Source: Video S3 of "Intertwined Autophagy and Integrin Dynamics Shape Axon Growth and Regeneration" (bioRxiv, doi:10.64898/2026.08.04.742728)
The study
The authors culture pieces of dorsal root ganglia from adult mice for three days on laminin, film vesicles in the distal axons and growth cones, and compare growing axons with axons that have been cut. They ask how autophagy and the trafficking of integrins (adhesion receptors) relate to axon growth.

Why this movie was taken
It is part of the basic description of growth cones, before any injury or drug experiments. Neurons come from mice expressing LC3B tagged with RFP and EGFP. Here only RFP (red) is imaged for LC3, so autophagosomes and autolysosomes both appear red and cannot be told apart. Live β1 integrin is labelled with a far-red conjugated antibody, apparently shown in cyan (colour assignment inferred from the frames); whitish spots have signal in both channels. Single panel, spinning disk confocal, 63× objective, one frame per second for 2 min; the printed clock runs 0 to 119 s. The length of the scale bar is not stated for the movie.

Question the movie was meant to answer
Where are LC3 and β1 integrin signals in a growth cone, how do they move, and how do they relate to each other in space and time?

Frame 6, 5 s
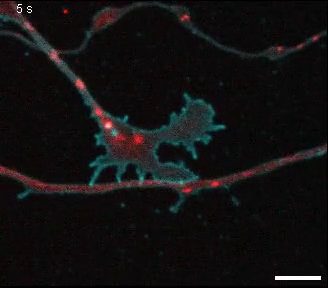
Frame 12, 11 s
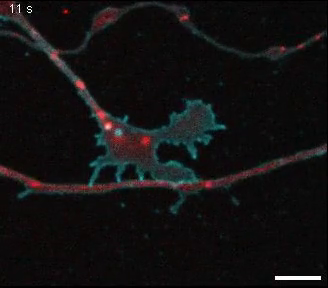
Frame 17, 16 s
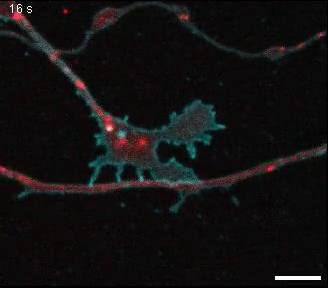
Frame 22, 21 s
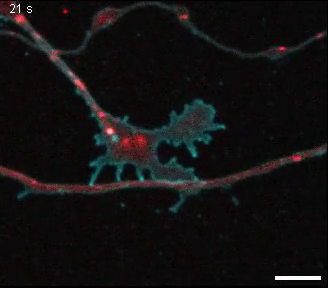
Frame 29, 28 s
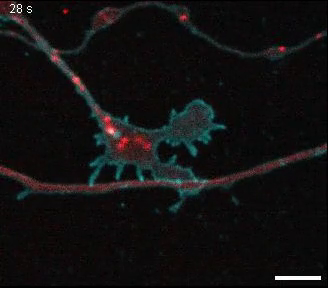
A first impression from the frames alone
A small punctum with both integrin and LC3 travels toward the tip, then its integrin signal vanishes at an LC3 body. Seen: a pale small punctum with both labels moves distally along the shaft from about 13 s and reaches a brighter LC3 body at 22–24 s, where its integrin signal is no longer distinct. Established: in other neurons autophagosomes formed distally are mostly carried toward the cell body. Inference: some LC3 compartments holding or attached to integrin may move toward the growth cone, which would suit delivery or local meeting better than simple disposal. Alternatives are two attached carriers, or an integrin vesicle passing over LC3 haze. Another pale punctum moves distally in the proximal bundle from 108 s, but its axon is unknown.

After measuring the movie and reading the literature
Integrin–LC3 spot moves tipward, then blends in
One small spot carrying both an adhesion receptor and an autophagy marker really does move a short way towards the axon tip, but its receptor signal blurs into its surroundings at an autophagy body without a clear sign of vanishing, and the authors already count such vesicles.

Autophagosomes in axons mostly travel towards the cell body. The first reader noticed a spot with LC3 and beta1 integrin moving the other way and thought its integrin vanished at a larger LC3 body.

What could not be settled comes first. Light microscopy here cannot separate one organelle from two attached carriers. The fate of the integrin after contact depends on how bleaching is corrected: uncorrected excess falls from 1854 to 1132 to 499 units over successive five-second periods, whereas corrected values mostly hold, and control segments drift by up to 1268 units at 28-32 s. Only the first few seconds after contact are interpretable.

The run itself is real: one event on one axon. Both channels have a moving peak at 14-22 s, at 1.3 and 1.2 px/s with an offset of -0.01 +/- 0.26 px. None of 1,809 displaced tracks matches both signals, and an unguided search found the same run as the strongest integrin run. Leakage, drift and shaft swelling do not explain it. With an inferred 5 um bar it covers only 1-1.5 um and stops before the growth cone.

At 22-23 s the compact peak is lost. A weaker integrin peak then sits beside the LC3 body until about 29 s, though part of it may have been there before, and segment integrin remains raised at 23-27 s under all twelve baseline and reference choices. So disappearance at contact is not confirmed, and blending is likelier (65%). Docking, fusion and transfer are untested.

In S21, the only other movie that could be scored, one dual vesicle ran tipward for about 4.7 um and reversed. Dual labelling was found in 5 of 10 tipward and 7 of 8 somaward integrin runs. This does not favour the reader's preference for delivery to the tip over disposal; neither is shown.

The paper already reports the class: 29.71% of anterograde beta1 vesicles in growing axons colocalise with LC3, against about 0% in static axons (Fig. 2I, Table S1). It is plotted again in Figs 4I and 10F, and traced in Fig. 10A. Fig. 1C uses this movie for a different, brighter spot. The 5 um threshold would file this run as stationary. Minority anterograde LC3 motion and bidirectional integrin transport are known separately.

What remains new is one undescribed encounter with an unresolved outcome. The finding is ordinary within this paper, and the claim that integrin vanishes should be dropped.

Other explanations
1. Two attached carriers: cannot be excluded at this resolution; about 30%. Zero lag fits equally.
2. Integrin vesicle crossing diffuse LC3 haze: 6%; red has its own moving peak.
3. Travelling swelling brightening both channels: 6%; shaft not wider at the spot.
4. Colour leakage or compression: 3%; measured leakage too small.
(These and the single organelle, 55%, are alternatives for the run.)
Separate question, fate at the LC3 body: 
5. Rapid loss, quenching or transfer of integrin at contact: 20%. For: the compact peak disappears and unreferenced excess falls 1854 to 1132 to 499. Against: referenced excess holds through 23-27 s and a peak stays beside the body.
6. Leaving focus or spreading along the shaft: 15%; not testable in one focal plane.
7. Transfer to the body: not shown; later integrin on it (about 10 grey levels) could be red leakage, although the same body had about 2.5 before contact.

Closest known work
Nearest: the source preprint (opened), same culture and labels, already counts anterograde LC3-beta1 vesicles; only this one short encounter is undescribed. PMC11134632 (opened, passages): LC3 vesicles in rat optic nerve, 85% of moving ones retrograde, anterograde ones averaging 316 nm/s; same minority tipward motion, no integrin. PMC12005423 (opened, passages): newly endocytosed cargo and autophagosomes do not co-migrate in mid-axons; a contrast, with other cargo and region. PMC5702059 (opened, passages): integrins and Rab11 carriers move bidirectionally in axons, direction set by ARF6, and adult DRG axons permit integrin transport; no LC3 in the passages read. PMC6927751 (not opened, abstract only): anterograde late endosomes/lysosomes support axon growth. Left as new: a single undescribed encounter, n = 1, with unknown outcome.

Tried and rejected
My earlier statement that integrin persists for about 30 s is withdrawn: the unreferenced excess falls and control segments rise by up to 1268. Spot integrals in a check discarded (wrong normalisation). Gaussian fits fail beside bright LC3 bodies at 8-9 s and from 23 s. A link to an earlier passage of another LC3 body (67-69 px, 0-8 s) is not claimed: the track jumps 10 px. Transfer to the LC3 body cannot be separated from red leakage. The punctum at 108-119 s shows in the kymograph but its axon is unknown and it did not emerge as an integrin run in the unguided list. The search accepts jitter and moving bright bodies, so its counts are upper limits.

